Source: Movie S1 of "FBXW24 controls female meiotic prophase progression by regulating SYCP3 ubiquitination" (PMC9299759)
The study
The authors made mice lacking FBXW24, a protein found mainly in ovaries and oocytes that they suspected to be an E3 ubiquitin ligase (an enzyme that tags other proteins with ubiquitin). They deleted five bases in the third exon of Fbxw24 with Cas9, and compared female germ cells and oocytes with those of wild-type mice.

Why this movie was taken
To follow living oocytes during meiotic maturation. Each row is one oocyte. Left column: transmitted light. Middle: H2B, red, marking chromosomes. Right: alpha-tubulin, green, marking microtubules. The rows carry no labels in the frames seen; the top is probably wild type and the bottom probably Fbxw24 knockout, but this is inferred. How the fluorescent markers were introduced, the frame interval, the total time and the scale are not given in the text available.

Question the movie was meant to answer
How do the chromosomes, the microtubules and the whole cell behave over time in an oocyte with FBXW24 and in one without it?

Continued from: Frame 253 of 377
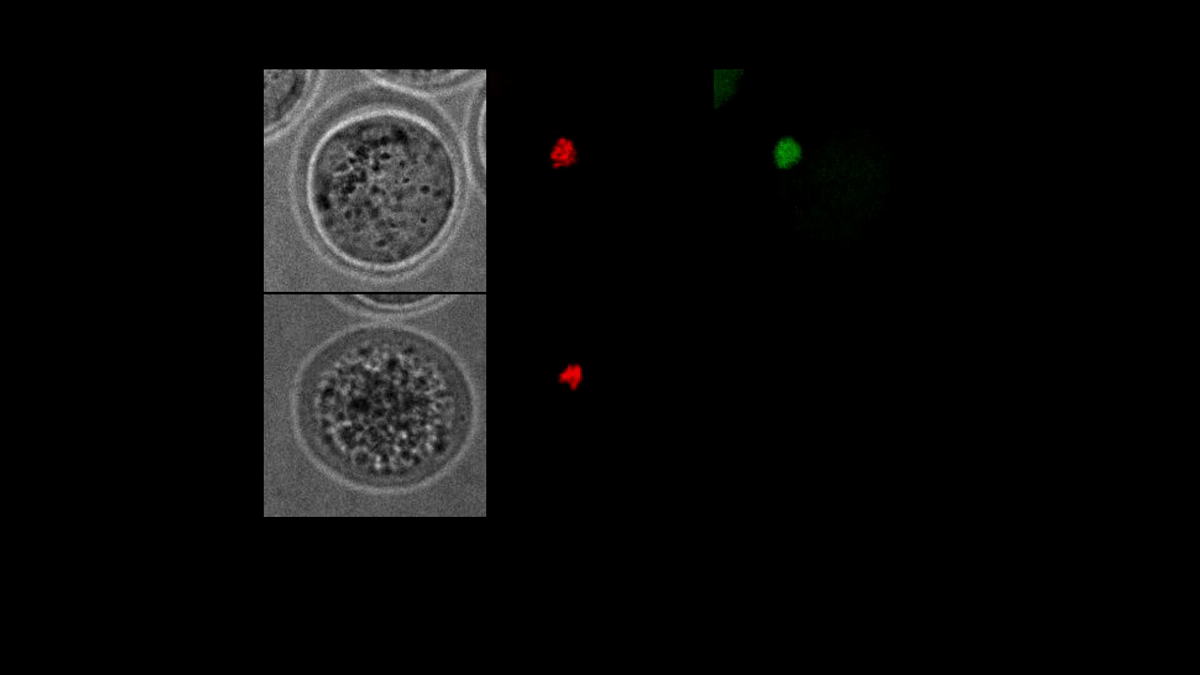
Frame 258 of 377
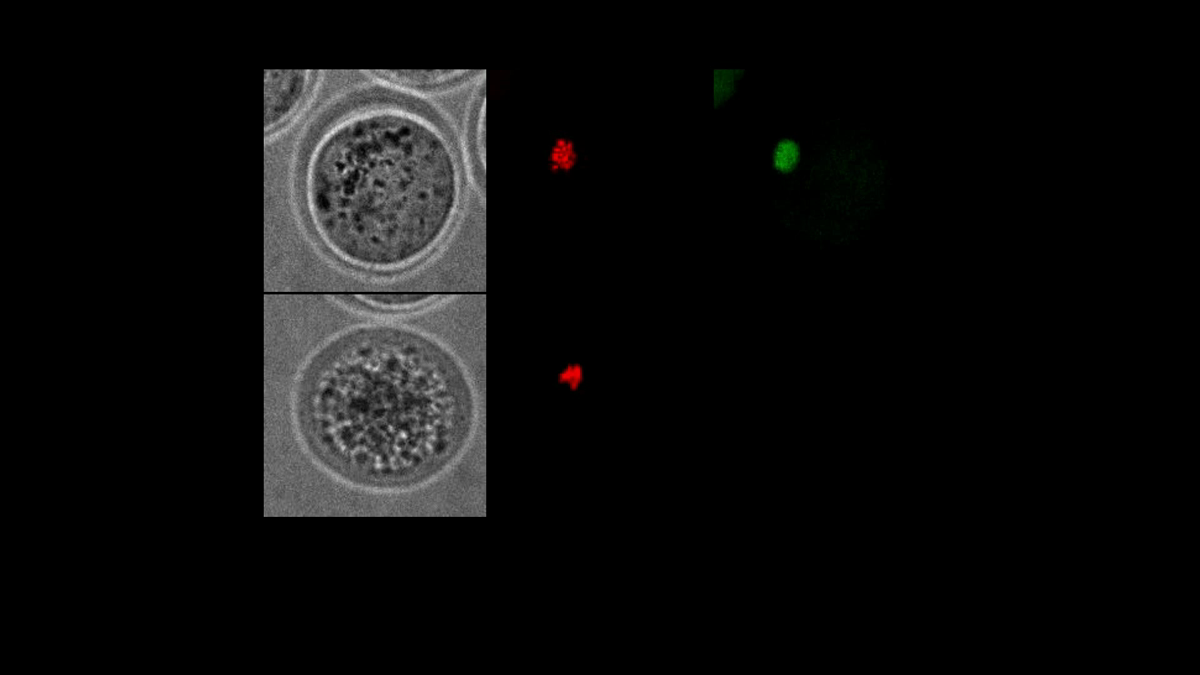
The upper oocyte is still holding its bivalents together within one spindle near the cortex, so it probably remains in metaphase I or close to it. Its H2B rosette resolves into slightly more distinct, evenly spread bodies, and the alpha-tubulin profile goes from nearly round to a little oval. Both fit a plate still seen close to end-on, with a small tilt and minor bivalent movements. This view would hide any bivalent displaced toward a pole, so alignment cannot be judged. Dark organelle clusters remain mostly in the spindle's half, about four fifths of their area, which supports gathering or retention there.

The lower oocyte shows no recovery. Tubulin stays absent, the H2B clump keeps its shape and place, and the coarse cytoplasmic texture is almost unchanged apart from slight local shifts. Without organized transport or a spindle, what remains is an inert remnant inside the zona, which supports death rather than a pause in meiosis.

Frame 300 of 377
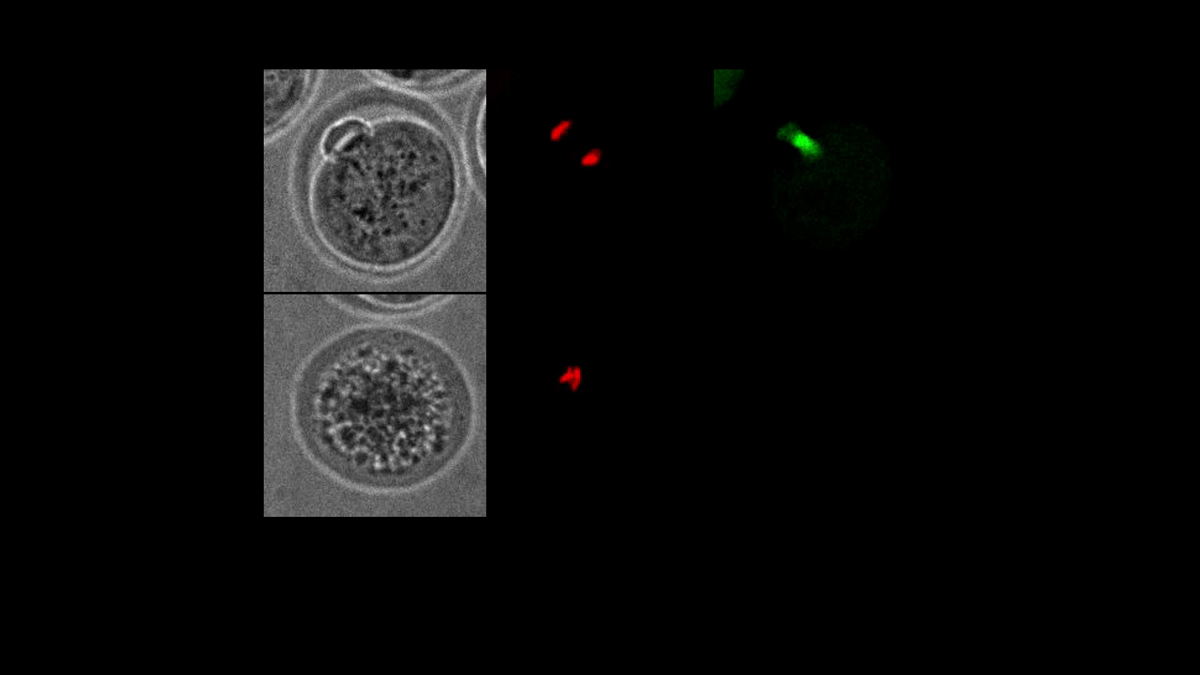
The upper oocyte has completed homologue separation and is pushing out its first polar body. Its bivalents stay in a rosette at first, then compact and quickly part into two H2B masses as the spindle lengthens and swings radial to the cortex, so its end-on view ends with anaphase. The overlying cortex flattens, then bulges and pinches around the outer set, leaving one set in the small polar body and the other in the oocyte. No lagging chromosome is evident. This implies that the spindle checkpoint was satisfied and APC/C triggered securin and cyclin B1 destruction, letting separase cut arm cohesin.

Alpha-tubulin narrows and brightens between the sets, at the neck, as the contracting actomyosin ring probably compresses the midzone toward a midbody; final abscission cannot be seen.

The lower oocyte remains a lysed remnant, without tubulin and with its H2B clump undivided. Because it died first, its failure to divide does not demonstrate an FBXW24-dependent anaphase block.

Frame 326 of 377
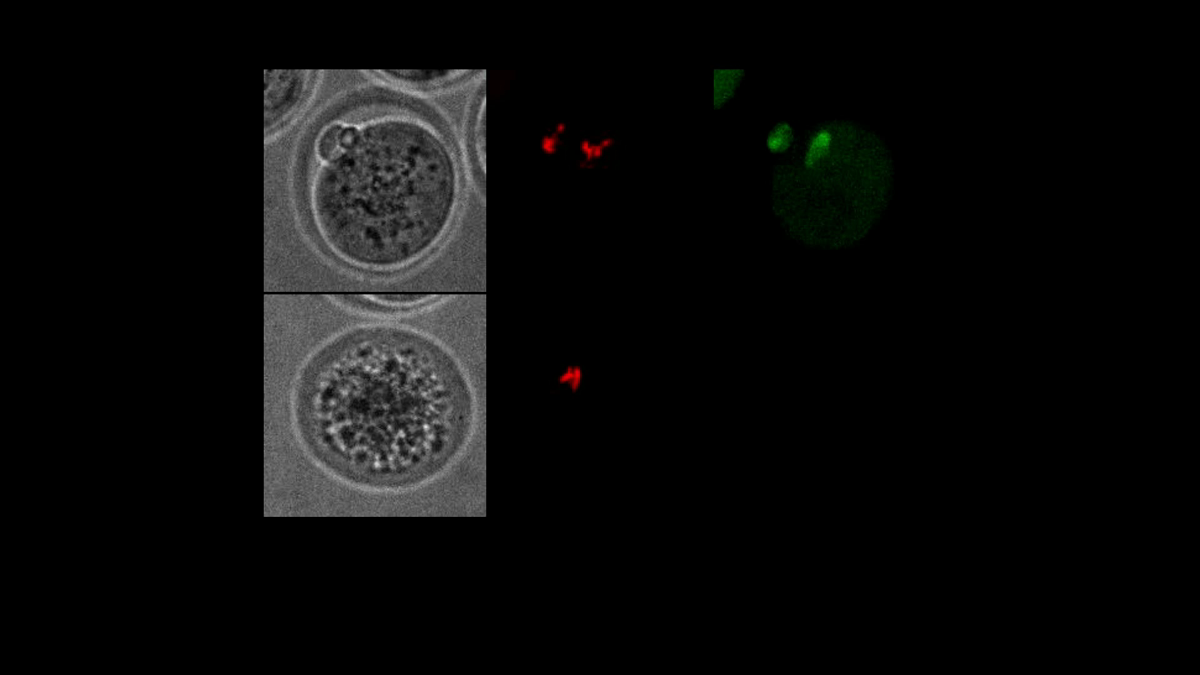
The upper oocyte is leaving telophase I and starting to build its meiosis II spindle. The midzone first persists as a band between the two H2B masses, thins to a weak link, then disappears, leaving one alpha-tubulin array in the polar body and another in the oocyte. This fits midzone disassembly and probably advancing cytokinesis, though abscission remains unresolved. In the oocyte, the compact chromosome set abruptly scatters into separate bodies, then partly regathers within an elongated array lying across the old division axis.

In normal mouse oocytes, CDK1 activity rebounds without an interphase nucleus forming, so chromosomes stay condensed; centromeric cohesin still joins sister chromatids as new attachments form. The scattering is therefore probably prometaphase II, not a segregation error. Diffuse cytoplasmic tubulin triples, far more than in the neighbouring oocyte, so the change belongs to this cell; subunits released from the midzone probably contribute. The polar-body chromosomes also loosen, and a small rounded lobe appears near its neck, showing neither chromosomes nor clear tubulin.

The lower oocyte remains an unchanged lysed remnant, so no matched comparison of this transition is possible.

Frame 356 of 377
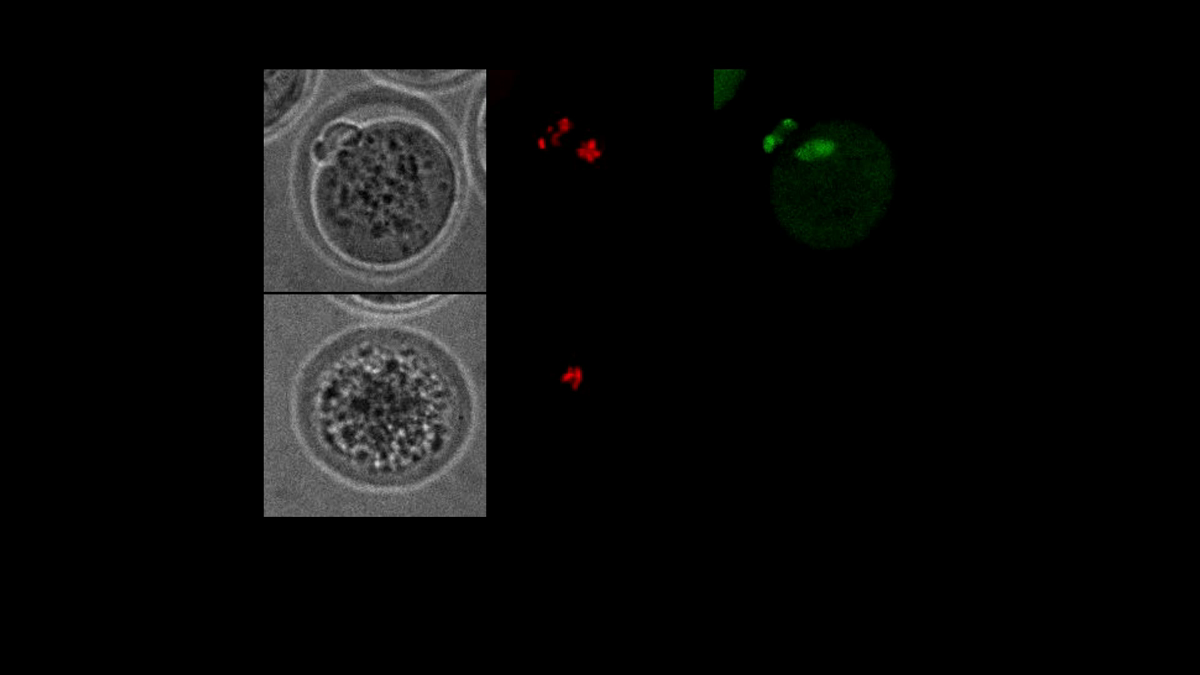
The upper oocyte is assembling its meiosis II spindle and settling it beneath the cortex. Early in the interval its alpha-tubulin array swings from oblique to nearly parallel with the overlying surface, then becomes a broader oval. Its scattered chromosomes gather into a compact but irregular cluster at the spindle's middle, probably as sister kinetochores attach to opposite poles. No narrow plate is clear, so this is late prometaphase II or imperfect metaphase II. In normal mouse oocytes, the spindle waits parallel to the cortex, anchored through actin, while EMI2 restrains APC/C until fertilization.

The first polar body elongates along the oocyte surface. Its H2B gradually spreads into separate bodies, and its tubulin draws out into two end patches with a weak link, while the relative sizes of its lobes reverse. This could be an attempted division or fragmentation; no completed split is visible.

The lower oocyte remains an inert remnant, so meiosis II cannot be compared.

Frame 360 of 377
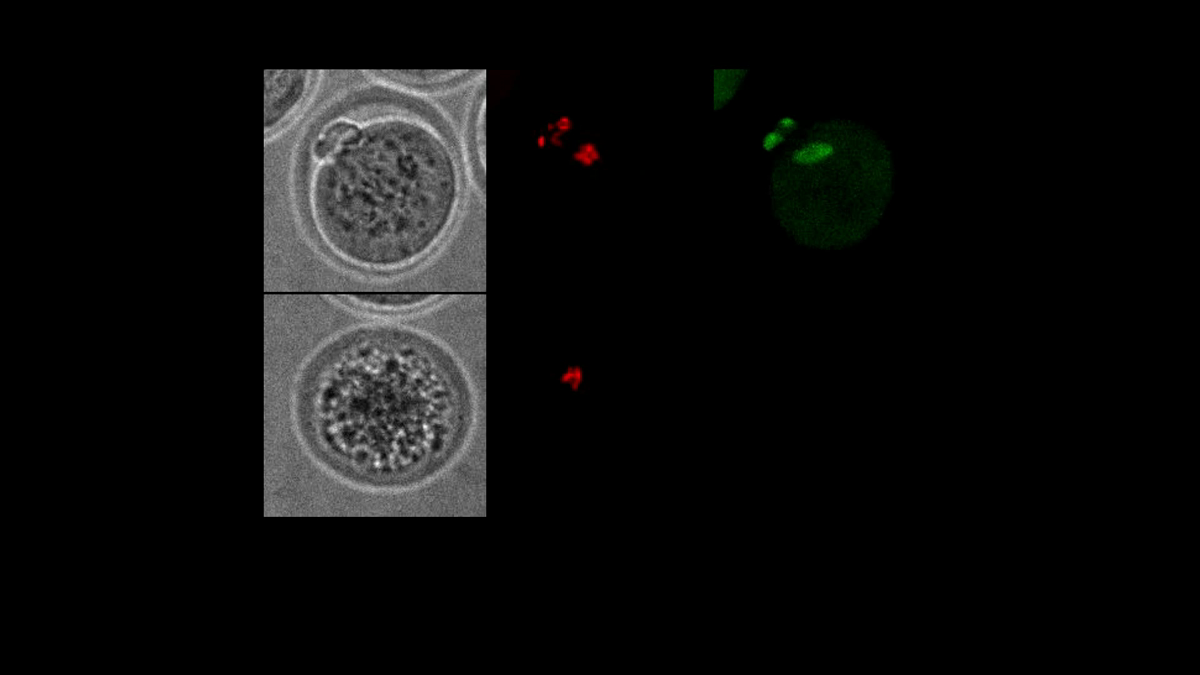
The upper oocyte is keeping its meiosis II spindle beneath the cortex while its chromosomes draw together. The alpha-tubulin array becomes a slightly slimmer oblong, still nearly parallel to the overlying surface, and H2B forms a more compact-looking cluster with fewer projecting arms at its middle. Sister kinetochores are probably still gaining and correcting opposite-pole attachments, although a small tilt could also compact the view. No narrow plate or sister separation appears, so the cell remains close to metaphase II.

In the first polar body, the weak tubulin link between the two patches dims a little further, while H2B stays in several bodies. Its outline does not pinch further; the notch between lobes even softens. With only one step between images, this dimming could be microtubule turnover or a focus change, so it is not evidence of division.

The oocyte's dark organelle clusters break into finer pieces except for one ring-like clump, showing that its cytoplasm is still mobile. The lysed lower oocyte is unchanged, which supports passive persistence.

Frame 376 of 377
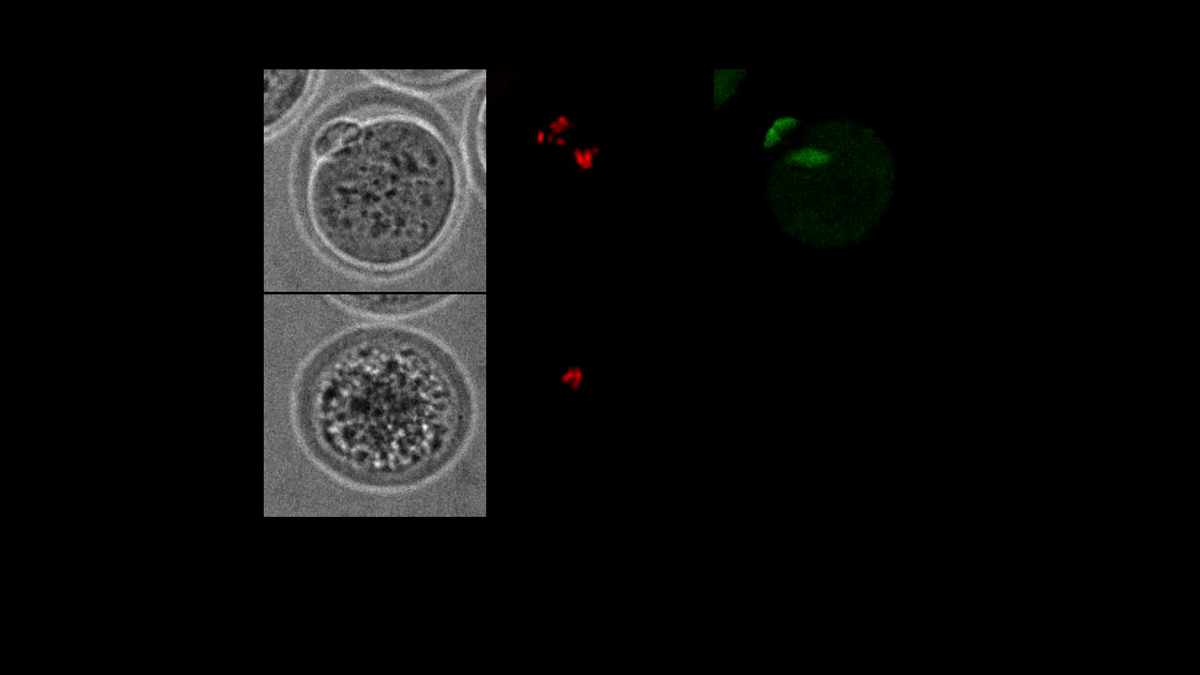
The upper oocyte is still refining chromosome alignment in its meiosis II spindle. H2B first compacts into a denser, ring-like cluster, then loosens into short bars lying across the spindle, as in an imperfect plate, while a small part projects toward one pole. Most sister kinetochores are probably pulled from both poles, but this chromosome or arm may still be poorly attached. The alpha-tubulin array tapers more at its ends, consistent with pole focusing, and turns slightly without lengthening, so the side-by-side bars are not good evidence of anaphase II.

In the first polar body, the two tubulin patches reconnect as one crescent while the notch between lobes shallows. Its microtubules therefore remain or re-form as one array, and division has not gone through, although H2B remains in several bodies.

The lower oocyte stays an inert remnant. Near the movie's end, one cell reached roughly metaphase II and the other died undivided, which alone cannot establish an FBXW24 effect.

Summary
A mouse oocyte matures by building a spindle without centrioles, aligning its bivalents, separating homologues into a small polar body, then entering meiosis II without an interphase nucleus. No clock is shown; the 377 frames hold 88 different images, each shown for about four frames, so times are frame numbers.

Both oocytes begin with condensed, unaligned bivalents in prometaphase I (frame 1), and both pass through a ring-like belt (about 18–43). Microtubules become visible from about 48–69, and both have assembled spindles with bivalents near the middle by 150. The lower oocyte carries its spindle from near the cell centre to the cortex (95–206), ending nearly end-on to the viewer.

The lower oocyte then loses most of its spindle signal and swells (219–232), and lyses between 232 and 236; its chromosomes stay as an undivided clump.

The upper oocyte separates homologues between 279 and 288, as its spindle turns radial to the cortex, and a polar body pinches off by 300. Its midzone is gone by 322. By 356–376 a new spindle lies beneath the cortex with imperfectly aligned chromosomes, around late prometaphase or metaphase II.

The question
The movie answers partly. It shows what each oocyte did, but not that FBXW24 made the difference. The upper cell, probably wild type, aligns bivalents, segregates them without a visible laggard, extrudes a polar body and rebuilds a spindle (150, 300, 376). The lower, probably knockout, assembles a spindle with stronger tubulin signal, gathers its bivalents and moves its spindle to the cortex (150, 206), but lyses before any anaphase (remnant at 253, 300 and 376). So spindle building and migration did not fail in it.

Its death hides whether it would have arrested, been delayed or divided. Stronger tubulin may reflect reporter level, since even a neighbour's diffuse tubulin rises steadily. With one cell per row and inferred genotypes, lysis could equally come from light, handling or culture.

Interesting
1. The lower oocyte's spindle loses about three quarters of its tubulin signal while the cell's radius grows about 7%, all before the membrane ruptures (206–232). The cell was failing first, perhaps through calcium, ion-pump or ATP disturbance. I am confident of the order; the cause is a guess. Image calcium, ATP and a membrane dye in many genotyped oocytes, with and without illumination.

2. The two spindles reach the cortex differently. The lower travels from about 0.2 to 0.8 of the radius from the centre; the upper starts near 0.6 and shifts little. In mid-metaphase the upper spindle lies nearly parallel to the cortex (150, 202), and it swings radial only as anaphase begins (279–288). Whether meiosis I spindles lie parallel before anaphase is disputed; in one study the membrane bulged only once anaphase had begun, in 20 of 20 oocytes, pushed by a spindle that actin propels (PMC6168559). The turn is fairly certain; its mechanism is not. Three-dimensional imaging with actin labelled, plus acute actin inhibition at anaphase, would test it.

3. The polar body's chromosomes disperse while its tubulin forms two patches, then rejoins as a crescent (356–376). It may attempt meiosis II, or be degenerating. I am unsure which. Kinetochore markers, CDK1 activity and caspase or membrane-integrity reporters would separate these.

